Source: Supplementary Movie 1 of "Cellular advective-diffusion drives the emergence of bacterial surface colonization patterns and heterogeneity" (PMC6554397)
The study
The authors grow the bacterium Caulobacter crescentus in microfluidic channels (PDMS bonded to a glass coverslip) under controlled flow of growth medium, and film how cells occupy the channel surface at different flow speeds. When an attached stalked mother cell divides, its daughter, a swarmer cell able to swim with a flagellum, may attach to the surface or be carried off by the flow.

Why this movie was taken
It shows the strong-flow condition, mean velocity 27 mm/s; a companion movie shows weak flow, 2.5 mm/s. The cells appear to be wild type (strain CB15) carrying a constitutive fluorescent protein, Venus or mKate; which one is not stated for this movie. Single panel, epifluorescence with a 40x objective, shown in inverted grey: cells dark, background light. One image every 5 min for about 24 h; clock in h:min:s at top left. Scale bar 10 µm. The direction of flow is not marked.

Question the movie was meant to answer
How does the population of cells on the surface change over a day at this flow speed, and where do the cells on the surface come from?

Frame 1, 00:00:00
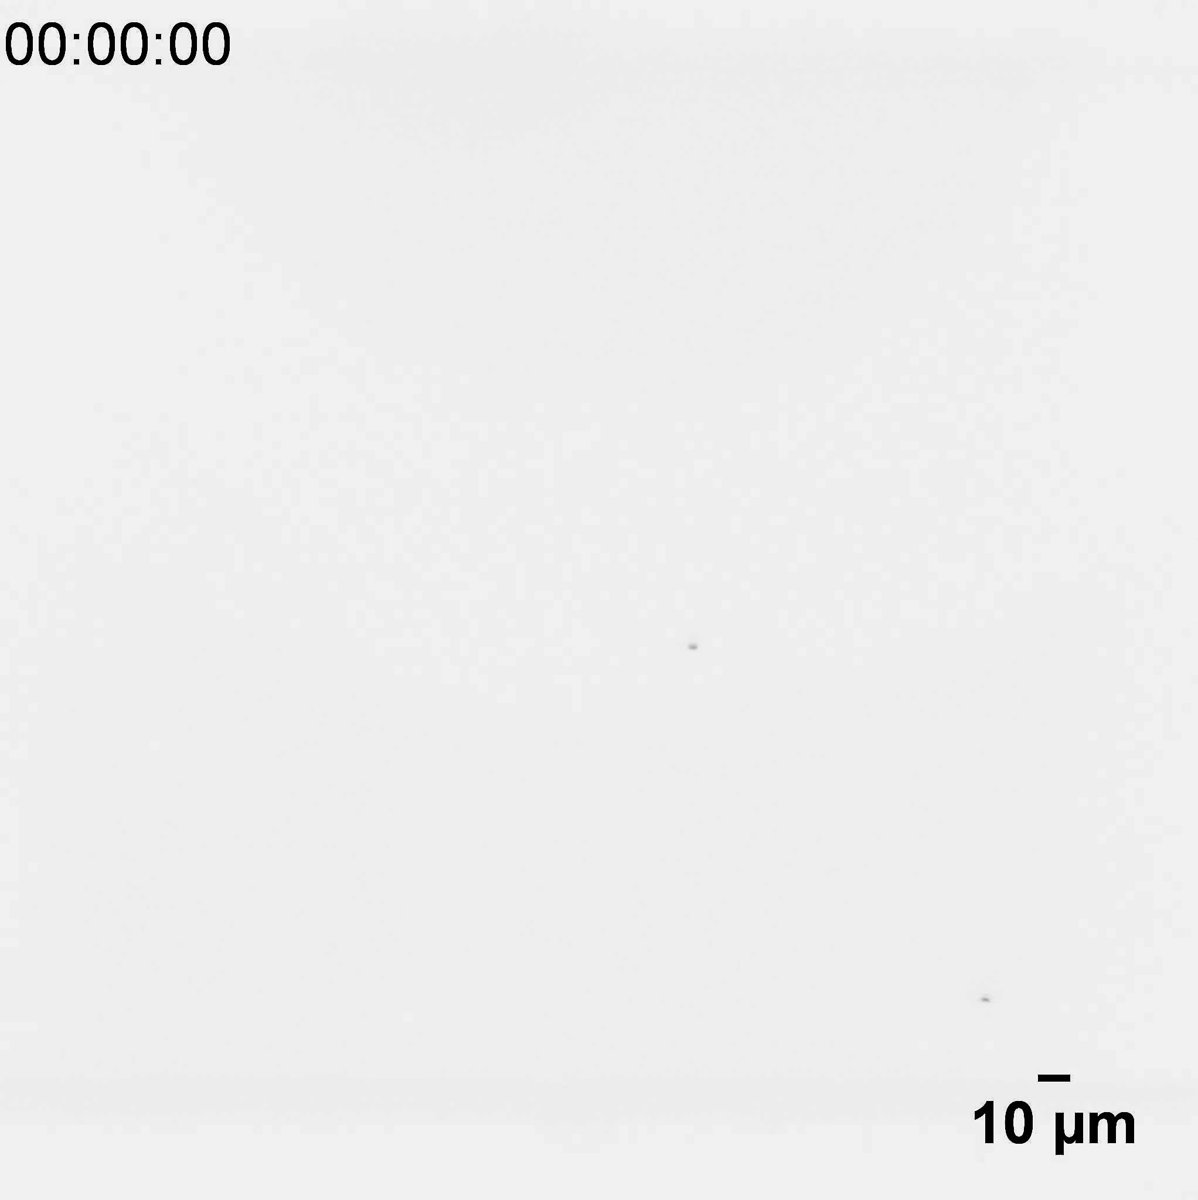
Caulobacter crescentus lives by an asymmetric cycle: a stalked mother, glued to a surface by the adhesive holdfast at its stalk tip, divides repeatedly, each time releasing a motile swarmer with a flagellum and pili at its free pole. From other work, pili and flagellum help a swarmer sense a surface, and it can then secrete its own holdfast within seconds to minutes and stay for good; otherwise it leaves and differentiates elsewhere.

Medium here moves at a mean of 27 mm/s, hundreds of times faster than a swarmer swims (tens of µm/s), although flow slows steeply toward the glass. A newborn therefore probably has little time to anchor, and once lost to the bulk it should rarely return. But flow also bends the curved mother downstream, which could press the newborn's pole against the glass before separation. The experiment tests which effect wins, and whether surface cells descend from local mothers or arrive from upstream.

At the start the surface is almost bare: only two fluorescent cells, roughly 150 µm apart, sit between the faint channel edges. Both are presumably holdfast-anchored founders, and their isolation should let nearby descendants be told from distant arrivals. Both lie roughly along the channel, as flow alignment would predict, but one frame cannot show attachment or division.

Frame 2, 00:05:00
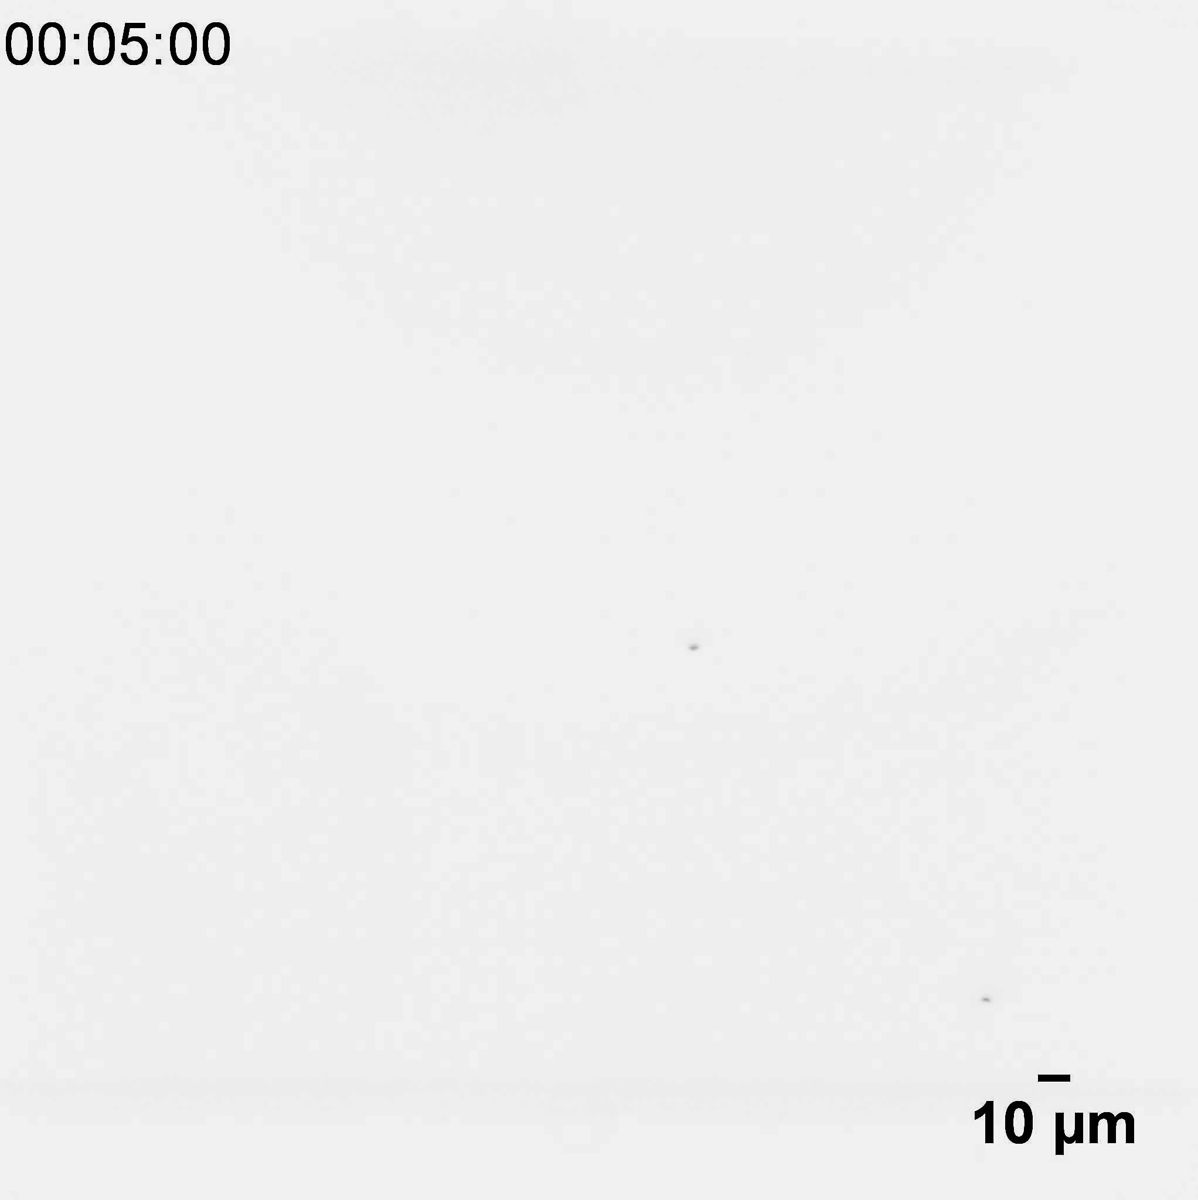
Both founders are holding on: each stays at the same spot on the glass, with no new cell beside either one and none settling elsewhere in view. In those 5 min, medium at the mean speed would travel about 8 m, so a loose cell would have been swept out of the field at once. This strengthens the earlier presumption that they are anchored, most likely by holdfast, which in other work resists forces far above the drag on a single cell near a wall.

The lack of offspring says little yet about flow. A stalked Caulobacter typically needs one to one and a half hours per division, depending on medium and temperature, so 5 min is only a small part of a cycle. Both cells are probably growing, but any elongation is too slight to resolve here. A division whose swarmer was carried away between images would also leave no second cell.

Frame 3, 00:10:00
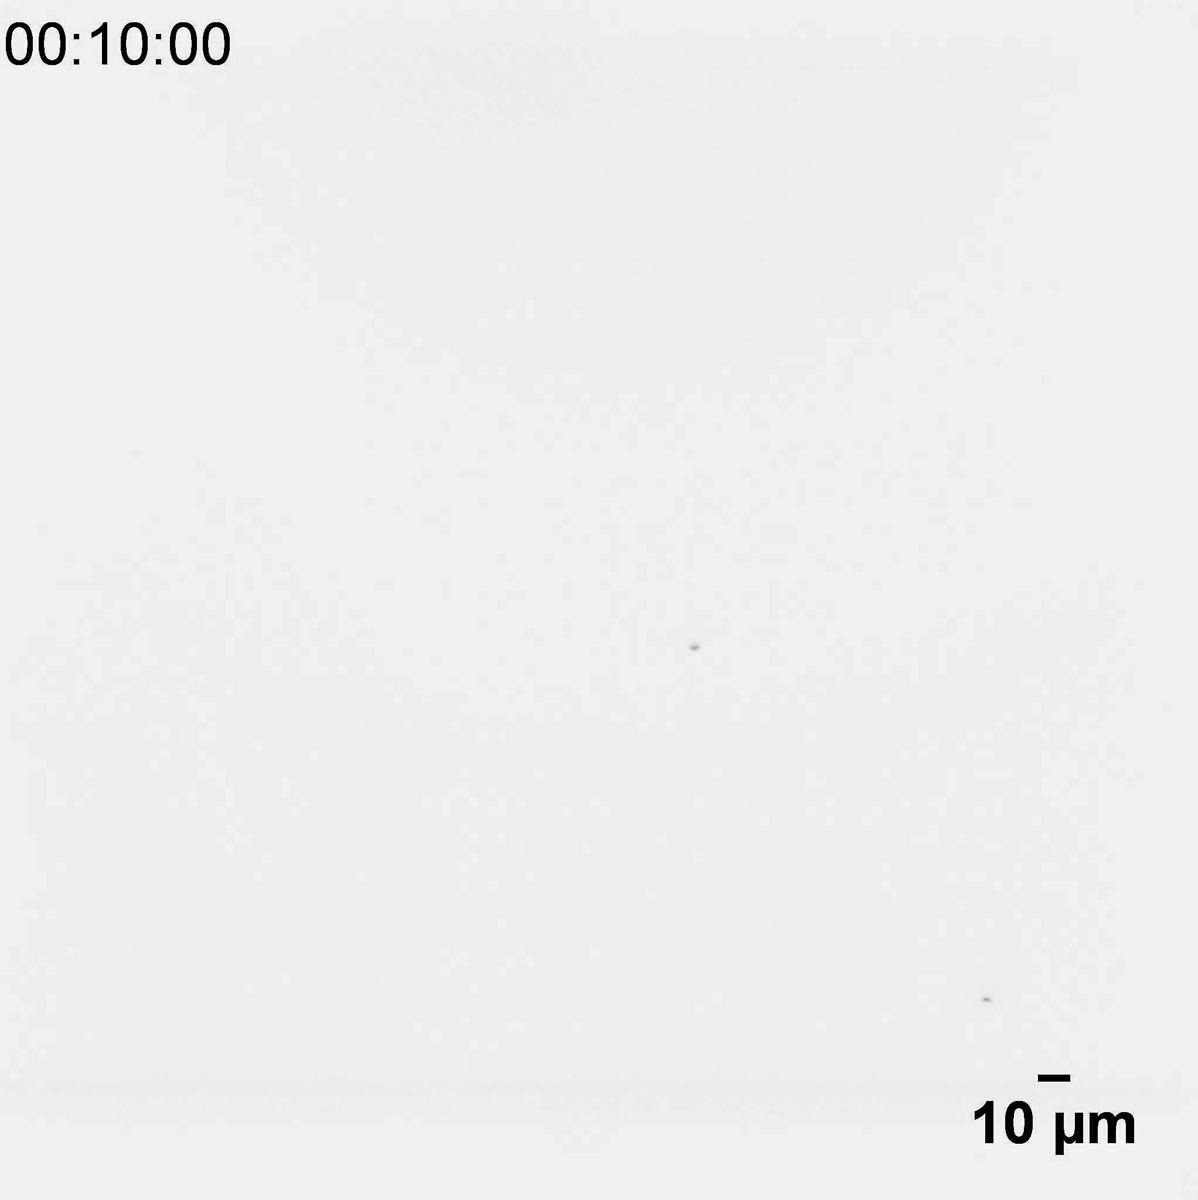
The population has not visibly changed: both founders hold the same spots on the glass, no daughter has appeared beside either, and no cell has settled from upstream. For the founders, that is another 5 min of anchorage under continuous shear, again as expected of holdfast. Underneath, each is probably partway through growth, replicating its chromosome and building the flagellum and pili at the pole opposite the stalk, but none of this can be resolved here.

The bare glass begins to bear on where surface cells come from. Ten minutes without a new arrival, across a field a few hundred micrometres wide, suggests that lasting attachment from the passing medium is rare, either because few cells are suspended in it or because those present cannot stay at the wall long enough to anchor. Brief touches between images would be missed, and ten minutes is too short to measure a rate.

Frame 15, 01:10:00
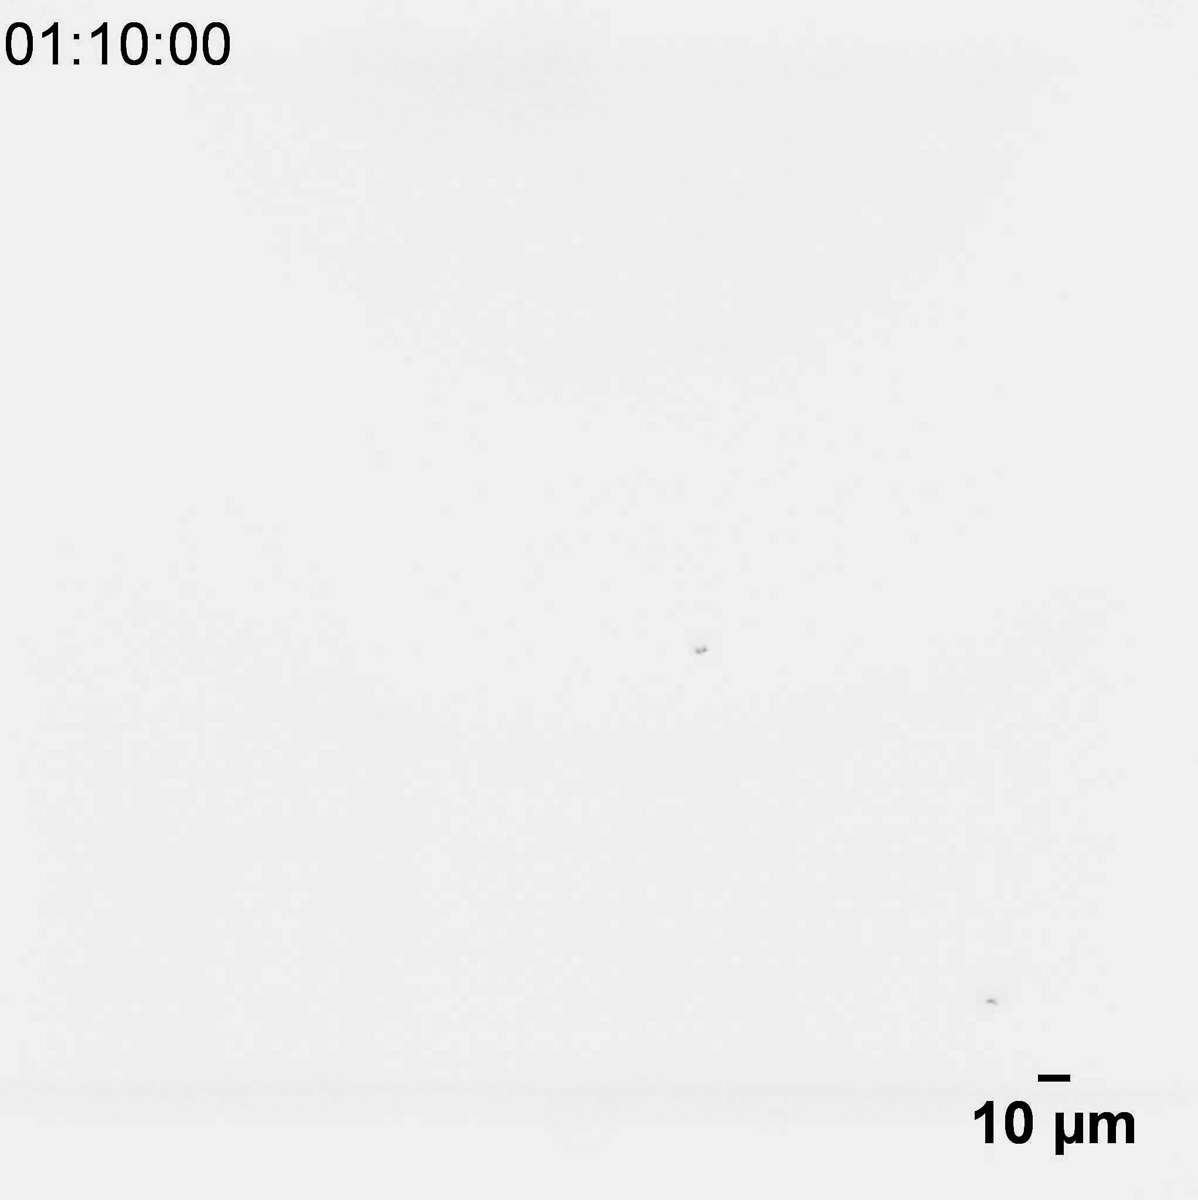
The founder near mid-channel is growing toward division, or has just divided. From about 40 min on it looks longer, and by 01:10 its fluorescence has two lobes, end to end along the channel. This fits a late predivisional cell in which the FtsZ ring is pinching the cytoplasm into stalked and swarmer halves, at about the time expected for one cycle. It could equally be a mother with a newborn already held at her free end, since a constriction and a fresh septum look alike at this resolution. If the second lobe stays and separates, the daughter has anchored; if it vanishes, the flow has taken her.

The other founder has not visibly produced a second cell, so the two are probably out of phase. Both shift together by about 2 µm, which is stage drift rather than sliding, so their anchorage holds. No cell has settled elsewhere in over an hour, strengthening the case that lasting arrivals from upstream are rare.

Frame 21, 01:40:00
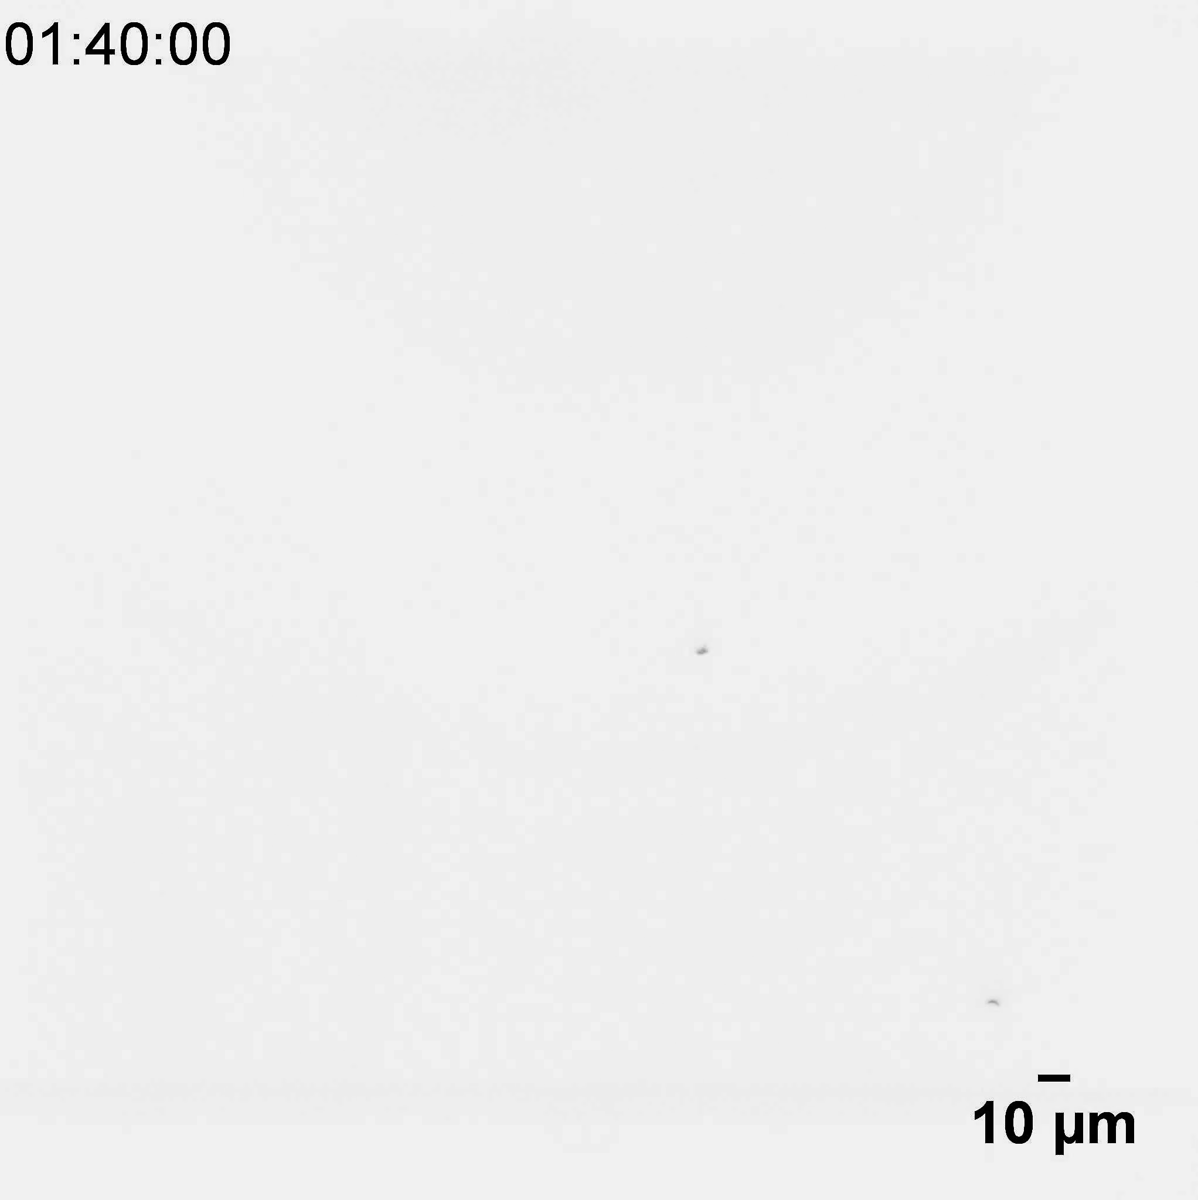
The mid-channel founder has very probably finished dividing, with the newborn still beside her. Her two end-to-end lobes persist through 01:25, but at 01:30 they draw abruptly into a shorter, more compact body that stays so through 01:40. A constriction cannot reverse, so the halves have either parted or swung together. A swarmer carried off would take close to half of the fluorescent protein with it, yet the total fluorescence is the same before and after the change and then goes on rising slowly. Mother and daughter are therefore probably lying partly side by side, although a change in tilt of a still-joined pair could look similar. My earlier test was too simple, since a retained daughter need not stand apart from her mother.

The other founder is elongating into a clearer crescent, the curvature that crescentin gives Caulobacter, and is probably approaching division. No cell has settled elsewhere, so any gain in the population so far would be local and by descent.

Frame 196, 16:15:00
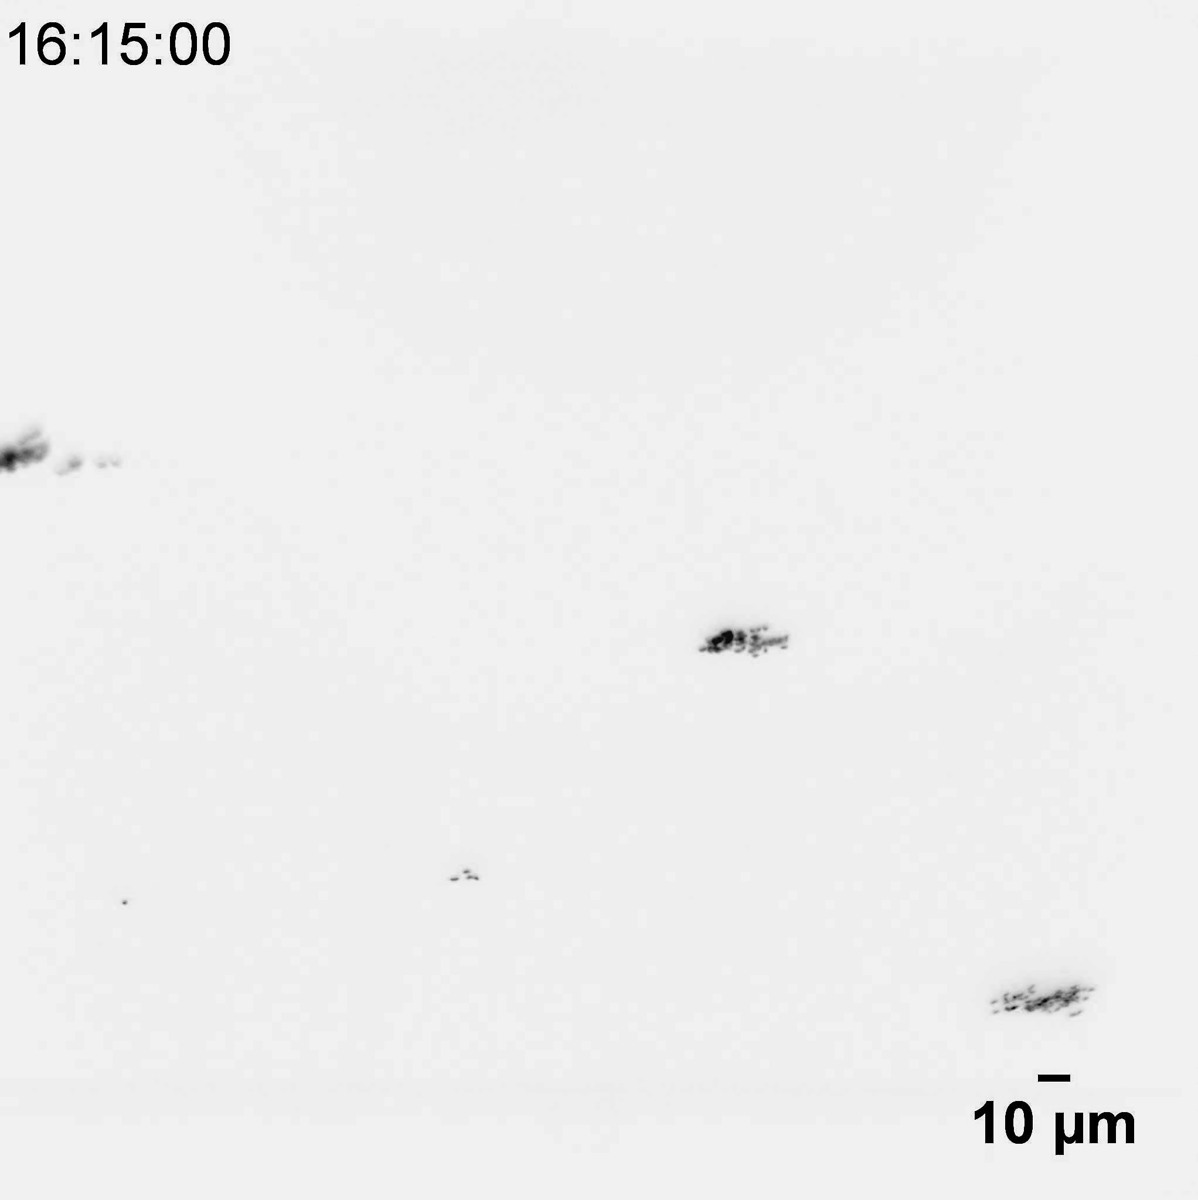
Each founder has built a narrow microcolony by dividing about every 100 min and keeping many of her newborns. The crescent-shaped founder first divides at 03:05: her length halves and a daughter lies about 6 µm to one side, holds there and divides in turn at 05:00. That founder divides again at 04:50 and 06:25, and both newborns stay. Just before 04:50 she straightens; in other work such stretching is driven by pili at the free pole and predicts that the newborn will attach (PMC6581867). Not every birth is kept. At 03:45 the mid-channel family abruptly loses about a fifth of its fluorescence, probably one newborn swept off.

By 16:15 the colonies hold roughly 30 cells each, about 30 µm long and 10 µm wide, all extending to the same, probably downstream, side. The crescent founder's colony doubled about every 2 h until 07:30, then more slowly, so later newborns were probably lost more often.

Arrivals are rare. A blurred colony enters at the upstream field edge from about 05:40. A single cell lands at 10:25, loses its first newborn at 12:15, keeps those of 14:00 and 15:45, and is now a group of about four. Another lands at 16:10 and by 16:15 lies about 5 µm upstream, perhaps pulled by retracting pili, which can move swarmers against flow (PMC6581867).

